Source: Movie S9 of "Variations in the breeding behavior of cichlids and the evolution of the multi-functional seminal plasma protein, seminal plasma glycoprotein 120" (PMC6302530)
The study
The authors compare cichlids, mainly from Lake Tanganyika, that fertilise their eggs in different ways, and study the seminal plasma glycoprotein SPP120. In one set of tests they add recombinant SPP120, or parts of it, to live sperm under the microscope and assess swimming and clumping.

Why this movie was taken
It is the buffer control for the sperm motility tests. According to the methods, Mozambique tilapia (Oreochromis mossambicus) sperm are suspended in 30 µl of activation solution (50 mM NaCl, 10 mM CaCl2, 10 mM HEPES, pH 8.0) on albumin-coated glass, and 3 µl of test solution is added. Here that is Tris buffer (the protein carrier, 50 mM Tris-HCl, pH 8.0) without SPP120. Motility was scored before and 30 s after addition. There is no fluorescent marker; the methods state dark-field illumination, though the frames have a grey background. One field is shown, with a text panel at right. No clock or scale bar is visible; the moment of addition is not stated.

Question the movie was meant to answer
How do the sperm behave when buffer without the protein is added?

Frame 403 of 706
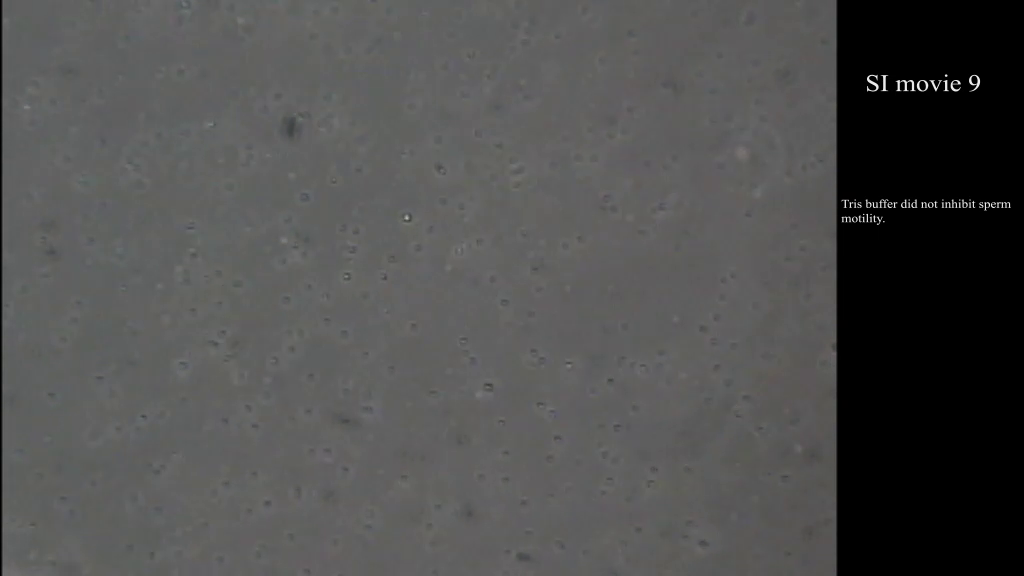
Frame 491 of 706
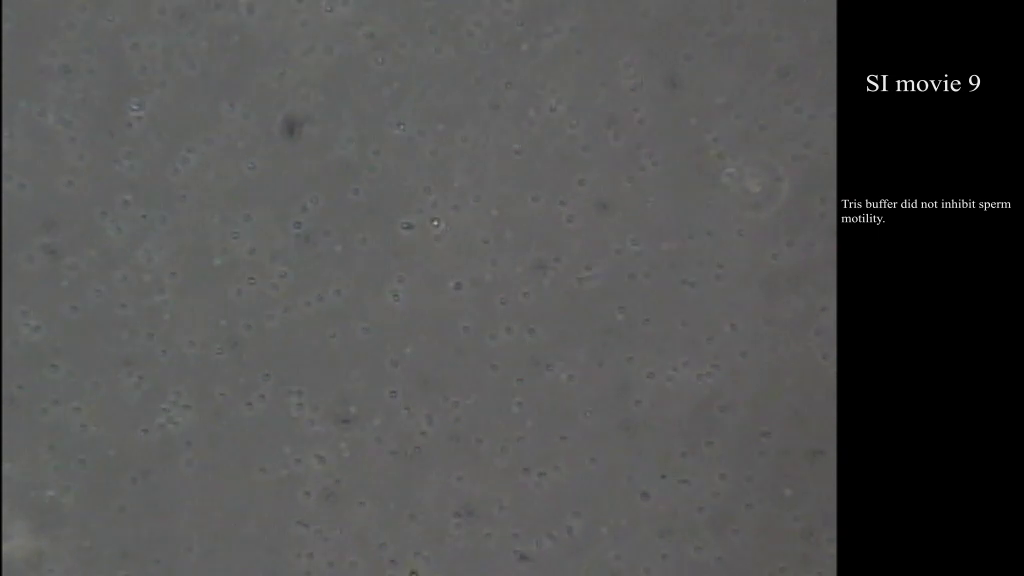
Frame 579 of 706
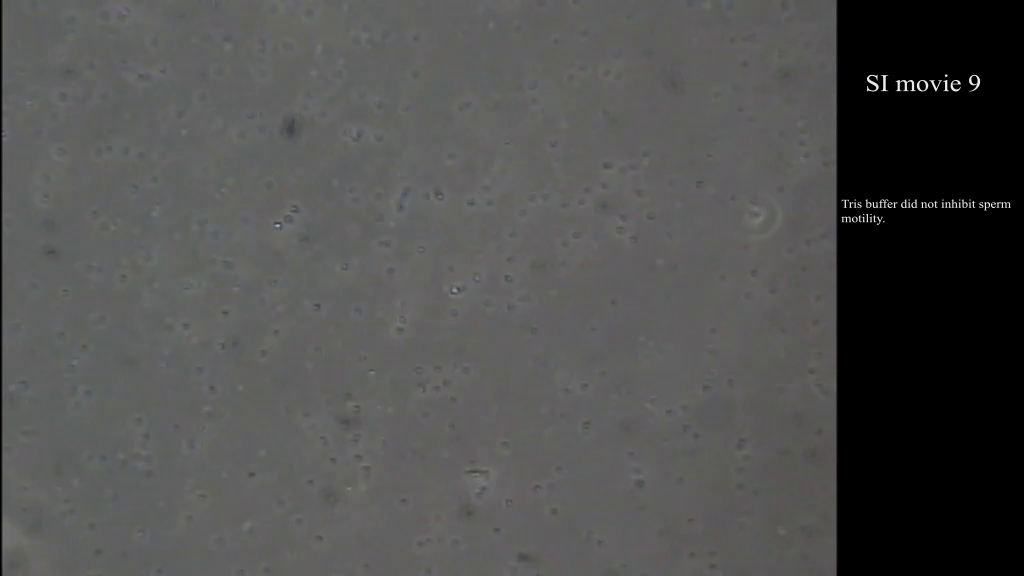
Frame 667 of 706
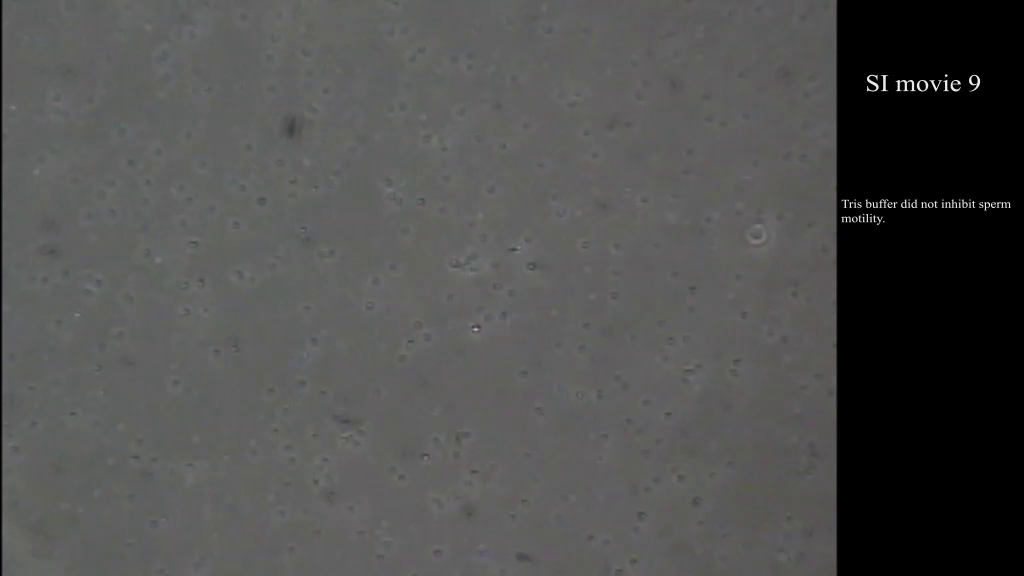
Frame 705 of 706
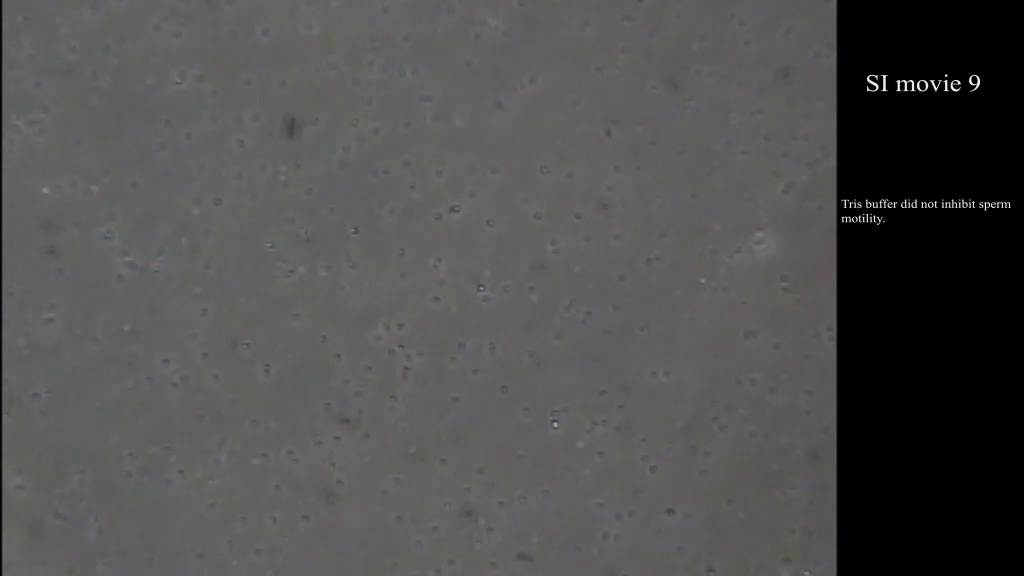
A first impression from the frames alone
The circling sperm's loop centre appears to migrate along with passive drift. In the contact sheets the bright head's positions at frames 403-463 lie around one centre. At frames 564-624 they lie around a centre shifted by roughly a loop diameter, in the same general direction as the pale body's creep and by a broadly similar distance (by-eye estimates). Inference: the cell circles freely in slowly moving liquid and is not pivoting on a fixed attachment to the glass. The earlier notes treat the loops as possibly caused by nearness to the glass and do not use the loop-centre movement.

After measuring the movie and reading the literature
Circling fish sperm is not pinned down
One tilapia sperm swam in nearly straight, circled for about seven turns while its circle moved across the field, and swam off, so it was not pinned to the glass; whether slow liquid movement carried the circle could not be decided.

What cannot be settled comes first: the movie has no passive particles known to lie at the sperm's depth, so whether liquid carried this cell's circle is untested.

What is seen is one bright sperm, followed in every kept frame from 361 to 705 and less surely from 321. It arrives along a nearly straight path, turns 239 degrees counterclockwise on screen, reverses near frame 393, turns almost 2500 degrees clockwise, and leaves on a slower, jagged path. During the clockwise spell the one-turn average position moves by (+26,+81) px, one to two loop diameters. A fixed pivot cannot do this, so that part of the first reader's inference holds for this cell. Brief or sliding contact is not excluded.

The reader also saw that the circle and a pale body creep alike. On average they do: (10,42) against (7,38) px per 100 frames, and several other faint bodies agree. Four of five loop-to-loop steps point that way, and taking out the pale-body drift cuts the vertical scatter of centres from 34 to 14 px. Three other circlers in the movie shift slightly down-right too. These favour carriage by liquid.

Other measurements weaken it. The standard error on five steps is (25,28), and the last step runs backwards. A no-flow swimmer rebuilt from this cell's own speed and turning moves its centre as far in 42% of runs; distance and direction agree in about 5%. The pale body is out of focus for most of the interval. Slow in-focus cells average only (6,6) px per 100 frames, and moving cells average a leftward drift.

One circler in movie S7 made six clean loops whose centre slid about 45 px. Stuck neighbours stayed put, and slow bodies moved roughly the same way but three or more times more slowly. So a circle can outrun its passive neighbours, although a shared direction leaves room for flow there as well.

The likeliest account is a free sperm whose own curvature wanders, perhaps with slow flow added. The shares are unknown.

The paper scores percent motile and aggregation; Fig. 7, which plots this control, shows no paths. Bull sperm switch between circling and wandering, mouse sperm reverse handedness by rolling, and trout sperm circle. What is left as new is one tilapia example. Beads at the same depth and a focus series would decide.

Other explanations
1) Carriage by slow liquid as the main cause (first reader), 0.4. For: mean centre drift matches the pale bodies; 4 of 5 steps agree; scatter falls in the pale-body frame; the 3 other S9 circlers with more than a few frames of centre data (26-35 frames) all shift down-right, (2,4), (8,18), (3,2) px. Against: SE as large as the drift's main part; 1 of 5 steps reversed; the pale body is out of focus for most of the interval and its halo shrinks, so it may report another depth or a focus-linked shift; slow in-focus cells average only (6,6) +/- (4,4) px/100 frames, though some may be stuck; moving cells average (-23,+24) +/- (9,8), opposite in x; the S7 circle outpaces its passive bodies.
2) Fixed pivot, 0.02: contradicted by the path.
3) Brief or sliding contact with the glass: not excluded, 0.15; the slowing from 9.1 to 5.8 px/step after 649 would fit.
4) Stage drift, 0.03: many slow specks do not share the motion; dust fixed in the image cannot test it.
5) Identity swap, 0.05: before 361, or near 643-647 where another bright cell passes.

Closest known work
Nearest, opened in passages: PMC13187331, bull sperm circling-and-wandering, random switching between circling and wandering; circling cells still diffuse; rolling can reverse chirality. Same: switch of gait, wandering circle, reversal. Differs: mammal, hyperactivated, viscous fluid. 
PMC4354980 (passages), mouse sperm: free non-rolling sperm circle; rare rolling switches clockwise and counterclockwise; transient attachment. Same: free circling and a handedness switch. Differs: mouse, flagellum resolved.
PMC8430650 (passages), rainbow trout sperm: tight circles, straighter paths with Ca2+ or osmolality, turn-and-run. Same: fish sperm circling. Differs: no loop-centre-versus-tracer analysis in the passages read.
PMC8431315 and PMC4031982: abstract openings only. Left as new: only the species and one tracked example.

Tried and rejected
Low-threshold links lost the cell; their loop statistics were not used. Ensemble velocity of moving cells is noisy and biased by swimming and linking errors, and disagrees in x with the pale bodies. First S7 retrack failed after 10 points (different background); with the original background it returned all 106 points. 'UL2' and 'BL' tracers were too short or unstable. The direction test (5%) is post hoc, on one cell, and its speeds already contain any flow present. No scale bar or clock, so no physical units. Literature search was short and open-access only.

